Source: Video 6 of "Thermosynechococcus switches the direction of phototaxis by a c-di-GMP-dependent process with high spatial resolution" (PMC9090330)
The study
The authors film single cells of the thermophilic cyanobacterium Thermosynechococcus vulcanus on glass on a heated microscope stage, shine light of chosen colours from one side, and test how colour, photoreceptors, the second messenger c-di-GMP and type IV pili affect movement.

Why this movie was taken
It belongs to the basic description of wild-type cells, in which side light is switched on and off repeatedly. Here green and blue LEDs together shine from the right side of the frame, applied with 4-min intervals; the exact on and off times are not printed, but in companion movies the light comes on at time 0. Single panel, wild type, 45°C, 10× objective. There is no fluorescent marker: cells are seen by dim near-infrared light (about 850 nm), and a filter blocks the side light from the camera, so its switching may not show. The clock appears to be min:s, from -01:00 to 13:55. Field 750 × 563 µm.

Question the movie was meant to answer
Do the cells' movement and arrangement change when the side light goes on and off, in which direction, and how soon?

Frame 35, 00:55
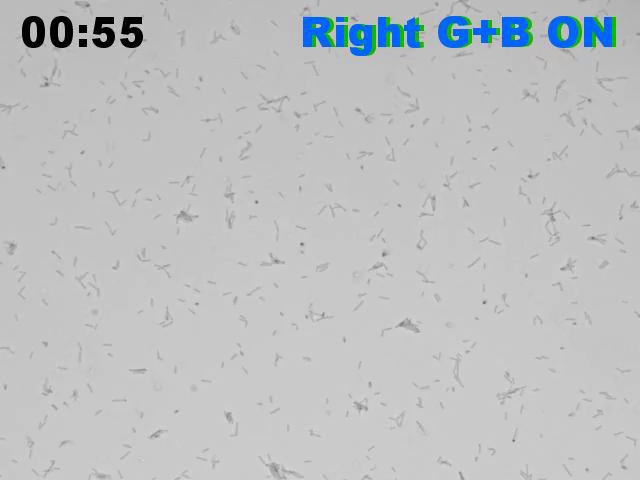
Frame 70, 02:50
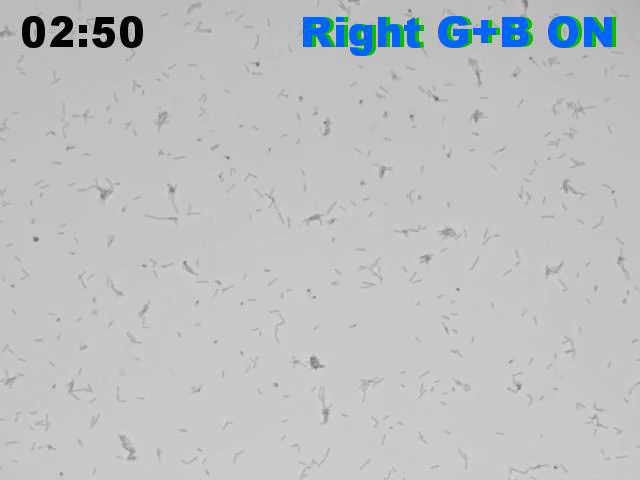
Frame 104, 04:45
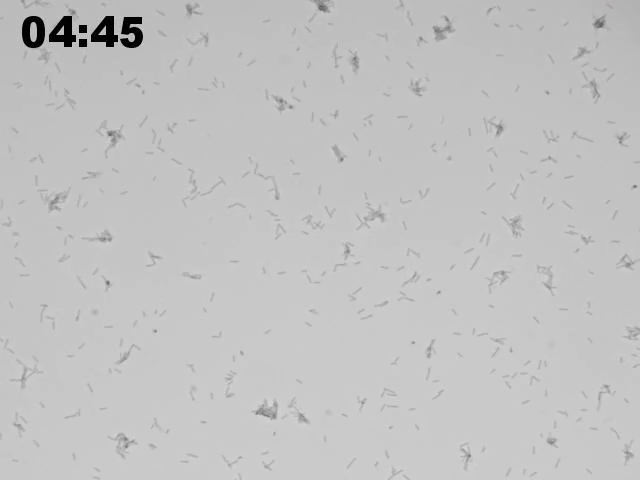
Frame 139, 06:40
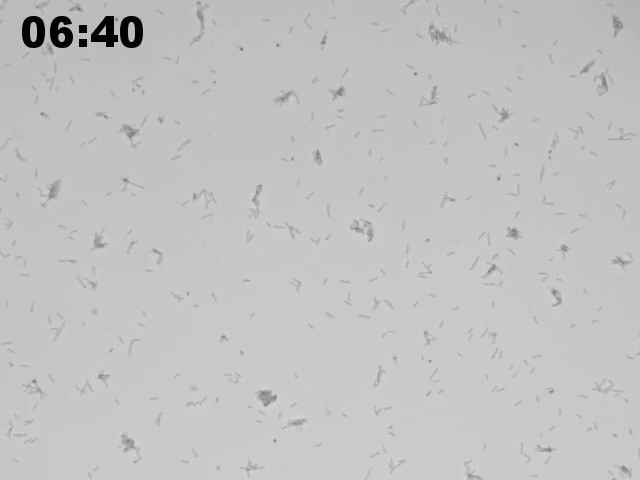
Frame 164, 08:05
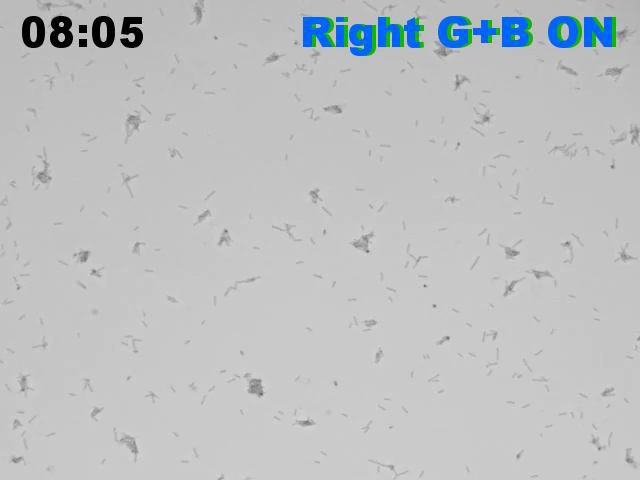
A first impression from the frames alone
Side light triggers gathering and compaction before it sets a direction. At both onsets the number of separate cells and groups drops by about a quarter (noted counts) while there is still no shared direction. Splayed groups at 08:05 are dense or triangular by 08:20 to 08:40, and retreat becomes common only from about 08:30. Inference: light drives two separable outputs, a fast non-directional increase in cell-cell pulling or grip, then a slower choice of which side of the cell pulls. Known work links blue light to c-di-GMP, but companion green-only movies also gather at onset, so the messenger alone is unlikely to explain the first step.

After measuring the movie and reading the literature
Light makes cells bunch before choosing direction
When side light comes on, these crawling bacteria bunch together within about 10-20 seconds, and at 5 of 6 light-ons followed by directed movement, clumps started heading towards or away from the lamp only about 14-28 seconds later.

These rod-shaped cyanobacteria crawl with retractable pili. The first reader proposed that side light first makes cells gather and only later tells them which way to go. The observation holds; the interpretation holds in part.

The limits come first. Nothing in the opened movies tests overhead light or retraction mutants, direct approach of neighbours could not be measured without bias, and one of six onsets shows no lead.

In the main movie light comes on at 0 and 8 min. Separate objects fall from 464 to 328, and from about 280 to 213, further than in any steady 20-s window. The drop survives four thresholds with mass within 9%, so cells are touching, not vanishing. At the second onset groups of constant mass also tighten, beyond every steady window of that cycle; at the first, with 5-10 groups, this is only suggestive. Groups loosen after light-off.

Ramp fits put the middle of gathering at 14 and 18 s and the middle of clump retreat at 28 and 33 s. Across motile movies gathering appears at 7 of 7 dark-to-light onsets, and leads clump direction clearly at 5 of 6 that gain direction, by 14-28 s. The exception is the second green onset of Video 5, where both rise together. The first green onset there is a weak gathering case, because detected mass falls almost as much as the count.

Two single movies separate the outputs. Blue alone gathers cells without lasting direction. The ΔsesA mutant, lacking the blue-light c-di-GMP synthase, drops from 611 to 337 objects in 20 s under green, then disperses while heading for the lamp. SesA is therefore not needed. Pilus-less ΔpilB cells show no change.

What drives gathering is open. Independent motion with perfect sticking reproduces the count drop, so the count cannot show pulling. Tightening at constant mass argues for it; nearly unchanged speed in ΔsesA argues against speed alone. Photosynthetic energy as the trigger is a guess.

The paper reports the 30-s directional delay, fast microcolonies under blue or red, and larger groups after green plus blue. It dates aggregation in Video 4 to 1 min; counts put the start at 4-8 s. I did not find it timing gathering against direction, or describing the green or ΔsesA transient. Synechocystis also delays about 1 min before moving to light, without reported gathering in the passages read. The 2017 Synechocystis study could not be read. Best reading: a fast, non-directional gathering response, separable from the choice of side.

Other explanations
1. Faster random motion plus sticking on contact, no active pulling (about 40% as main cause of the COUNT drop). For: speed rises in the first 10-15 s in V6 onset 1, V5 and V4 (V5 onset 2: 0.31 to 1.13 µm/s); simulated independent straight motion with perfect sticking matches or exceeds the drop (V6 onset 1 at 20 s: 339-352 simulated, 352 seen; ΔsesA at 0.9 µm/s: 348, seen 337). Against: needs perfect sticking absent in the dark, and does not explain groups shrinking at constant mass.
2. c-di-GMP made by SesA under blue triggers the first step (about 5%). Against: green-only V5 and ΔsesA gather. Other c-di-GMP enzymes at dark-to-light are untested; Fig. 3C has no dark value.
3. One process, with direction starting together but too weak to detect (about 25%). For: V5 onset 2; V6 onset 2 singles; 4-5 s sampling; clump speeds average many cells. Against: ramp midpoints differ at 5 of 6 onsets, and the V2 and V8 dissociations.
4. Segmentation, focus or drift artefact (<3% overall). Against: thresholds, flat ΔpilB, whole-field shift under 0.6 px per frame. For, at V5 onset 1 only: mass loss nearly equals the count drop, though the mass share in large groups rises 0.07 to 0.19.
5. Slow clumping trend: real in V6 and V4, but the onset steps exceed the steady range.

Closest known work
Nearest: PMC9090330 (source, opened): same cells and light; directional delay and light-induced microcolonies reported separately. Left as new: their order in time, gathering under green, its reversal in ΔsesA.
PMC4758948 (opened, keyword passages): Synechocystis under one-sided light took about 1 min before moving directly to the lamp. Same: a directional delay. Different: coccoid cells; no gathering during the delay in those passages.
PMC5340875 (opened, keyword passages): Synechocystis motility under light switches; speed hard to separate from photosynthetic energy. No seconds-scale gathering in those passages.
Abstract openings only: PMC5736714, PMC3763999, PMC8609350.
Nakane & Nishizaka 2017, cited for the delay in Synechocystis, was not read and is the likeliest place for a precedent.

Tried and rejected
Measurements against the reading:
- V5 onset 2: no lead of gathering over direction; V6 onset 2 singles: lead unresolved.
- V5 onset 1: detected mass falls 10-18% with a 17% count drop.
- Neighbour approach: no inward bias at 4-30 µm in any movie; merging pairs drop out, so this is uninformative, not supportive.
- Perfect-sticking simulation reproduces the count drop.
- Compaction at V6 onset 1 is within or just beyond pre-light scatter; in V8 only 9-10 groups, and steady windows scatter from x0.88 to x1.24.
- Adding blue to green in ΔsesA: a smaller dip (log change -0.126, steady worst -0.072), direction unchanged; one event.
- V6 onset 2 count does not rebound, so reversal in light is not general.
- V6 onset 1 early lampward blip (clumps +0.34±0.14) did not repeat and is not claimed. V4 clumps also show -0.28±0.09 just before light, so single-frame errors understate noise.
- Density variance rises at 9-38 µm at onset in V6, V4, V8, less in V5.
Gated linking underestimates fast cells. Bootstrap intervals cover cell sampling (direction) and count noise, not differences between cultures; onsets within one movie are not independent.

